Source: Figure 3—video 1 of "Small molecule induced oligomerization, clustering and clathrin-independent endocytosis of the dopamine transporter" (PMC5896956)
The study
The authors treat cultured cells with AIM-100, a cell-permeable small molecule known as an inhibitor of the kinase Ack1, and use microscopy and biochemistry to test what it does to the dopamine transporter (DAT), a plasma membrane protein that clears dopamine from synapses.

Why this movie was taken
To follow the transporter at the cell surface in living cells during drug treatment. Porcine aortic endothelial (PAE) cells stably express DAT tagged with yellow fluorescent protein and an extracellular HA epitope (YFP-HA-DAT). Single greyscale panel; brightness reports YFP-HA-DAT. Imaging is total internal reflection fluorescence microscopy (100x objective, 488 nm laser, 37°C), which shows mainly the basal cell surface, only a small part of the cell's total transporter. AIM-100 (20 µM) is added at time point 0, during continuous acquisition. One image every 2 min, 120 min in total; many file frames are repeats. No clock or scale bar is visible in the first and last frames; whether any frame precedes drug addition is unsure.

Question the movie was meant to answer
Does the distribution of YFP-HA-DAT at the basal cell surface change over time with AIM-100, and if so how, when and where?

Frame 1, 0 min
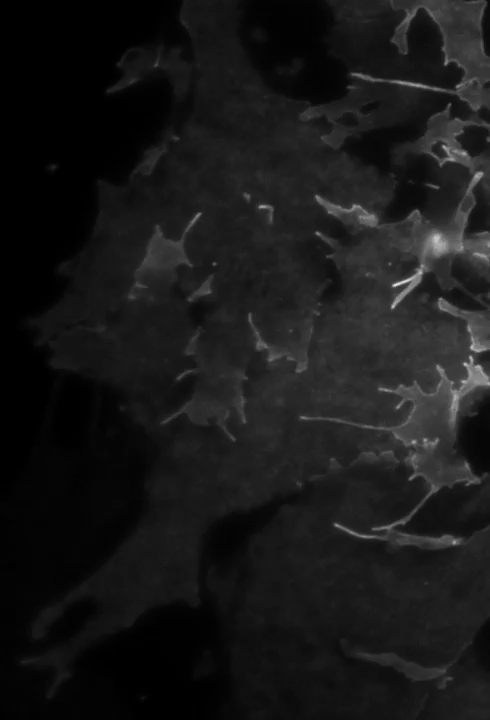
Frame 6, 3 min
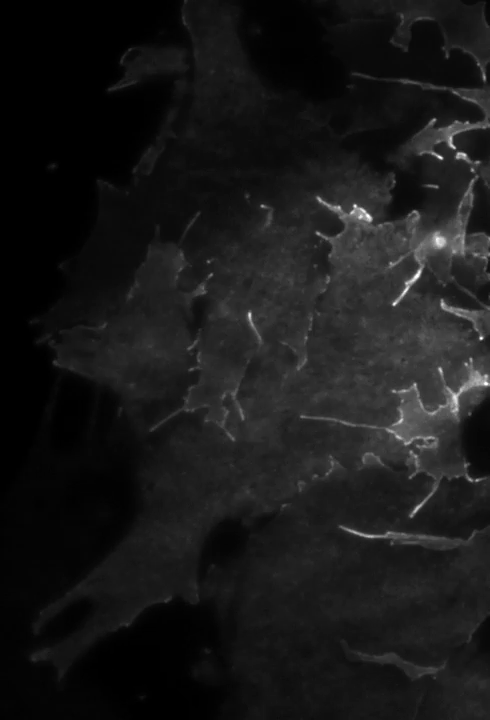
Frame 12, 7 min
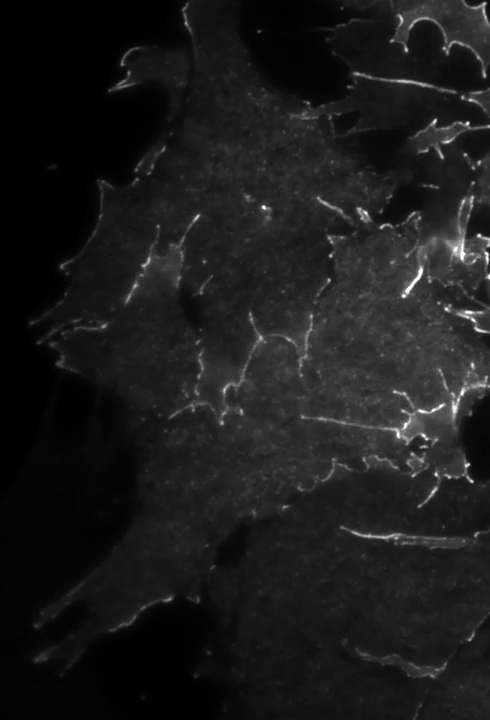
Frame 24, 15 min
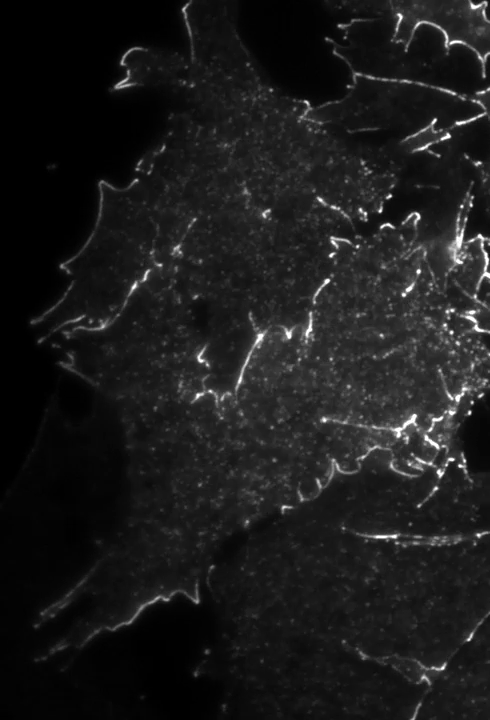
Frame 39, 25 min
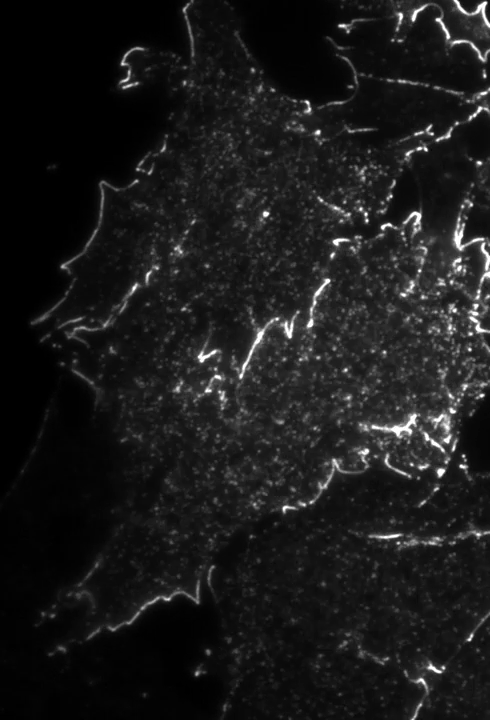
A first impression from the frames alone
Transporter sharpens along edges minutes before most flat-membrane puncta appear. Seen: margins sharpen at about 5-7 min when the flat membrane is only faintly granular, and puncta multiply from about 10 min. Inference: curved edges capture or nucleate DAT assemblies before flat membrane does, perhaps because local concentration there crosses a threshold first. The collapse of sheets at the same time is a serious confounder.

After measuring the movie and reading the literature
Some sharp cell edges brighten before flat membrane
After the drug AIM-100 is added, 3 of 10 measured stretches of cell edge gain a strong bright line of dopamine transporter by 8 minutes, when the flat underside of the same cells is still mostly smooth, but how long the lag is depends on how it is measured and its cause is untested.

AIM-100 makes the dopamine transporter (DAT) cluster and leave the cell surface. The first reader proposed that cell margins brighten before flat membrane becomes dotted, perhaps because curved edges capture DAT first. I could not test that cause: there is no membrane dye, untreated movie or second field. The timing holds for some edges only.

The file has 61 real images two minutes apart. I compared ten stretches of boundary with flat membrane of paired cells using one contrast detector. By 8 min half the tiles were positive in 6 of 10 edge segments, against 18-20 min in the paired flat membrane. At a stricter contrast, 3 of 10 segments on two cells qualified by 8 min: two on the left of cell A and the lower margin of cell C. In cell C at 6 min, 75% of edge tiles but 2% of flat tiles were positive. Across 285 boundary points that were quiet at the start, 44% were positive at 8 min against 7% of flat tiles; by 30 min the two were equal.

Several results count against a strong reading. Four of ten segments lit up only at 14-16 min, and one of these, on cell C, showed no lead over flat membrane at 8-10 min. The size of the lag is also not robust. Scaled to a 40-min plateau it reached 9-13 min, but flat clusters keep growing; scaled to 20 min it is about 2-4 min, and to 12 min only 0.1-1.4 min. A line is easier to detect than separate dots, and flat texture below about 20% of its final contrast could go unseen.

Sheet collapse, visible inside the field, cannot alone explain the lower margin of cell C. Its contour stayed within 1 pixel while edge-band fluorescence rose 2.6-fold by 20 min. Curling, thickening or settling onto the glass could still do so. Focus is unlikely: an off-cell speck was stable. Margins with sharper starting steps gained more rim, a modest correlation among non-independent points.

DAT is known to diffuse slowly and be retained at edges, and whether oligomerisation adds to this was left open. Early capture of oligomers at some edges would fit, at about 35%; geometry is equally likely, and detectability about 25%. These margins were not enriched at 0 min, so a prior concentration threshold has no support.

The paper already reports strong edge accumulation, as simultaneous with planar clustering; its figures plot pooled puncta and one filopodium, or later endpoints. What remains new is modest: edges differ, and some lead.

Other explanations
1) Geometry (about 35%): margin thickening, curling, or settling onto the glass puts more membrane into the TIRF field. FOR: sheets collapse nearby at the same time; L1 contour shifts outward; no membrane dye. AGAINST: B1 contour still to <1 px while band rises 2.6-fold, though dorsal membrane or vertical movement would not show.
2) Detectability and scaling (about 25%): a continuous line exceeds a contrast threshold before separate sub-resolution dots, and flat clusters keep growing. FOR: plateau-window result, injection result. AGAINST: C-B1 75% vs 2% at 6 min; other edges seen by the same detector do not lead.
3) Sheet collapse leaving a bright fold (about 5% as sole cause): fits internal lamella margins, not B1.
4) Focus or illumination (<1%): speck stable, rims keep growing after the 4 min darkening.

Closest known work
Nearest: PMC5896956 (source, passages opened): same movie, edge accumulation called simultaneous. Left as new: a per-segment measure showing that some edges lead and some do not.
PMC6872175 (passages opened): DAT quantum dots slowest at cell edges (median D 0.010 vs 0.035-0.042 um2/s), curvature proposed; no induced oligomerisation in passages read.
PMC5511133 (passages opened): conformation-dependent DAT accumulation in filopodia and edges; leaves open whether oligomerisation adds to it.
PMC8010718 (passages opened): AIM-100-like compounds, puncta after 5-7 min (DeltaN-DAT) or at least 10 min (wild type); concave inward-facing model; no edge timing in passages read.
PMC9719557 (abstract only): Piezo1 curvature sorting, different protein.
Searches for edge-first clustering gave no match among the openings shown.

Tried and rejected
The claim of a 9-13 min lag is withdrawn: it depends on a 40 min plateau and falls to about 2-4 min (20 min plateau) or 0.1-1.4 min (12 min plateau). 'All well-labelled cells' rejected: 4 of 10 segments do not lead early. 'Thin' replaced by 'sharply bounded': thickness was not measured. Automated stationary/moving split misclassifies shallow edges. ROI 'A low' contained an edge line and was dropped. Mask-based apex-right profile replaced by fixed normals. Supplied times replaced by image number x 2 min. Segments were drawn by hand; the pooled boundary census is the check on this.

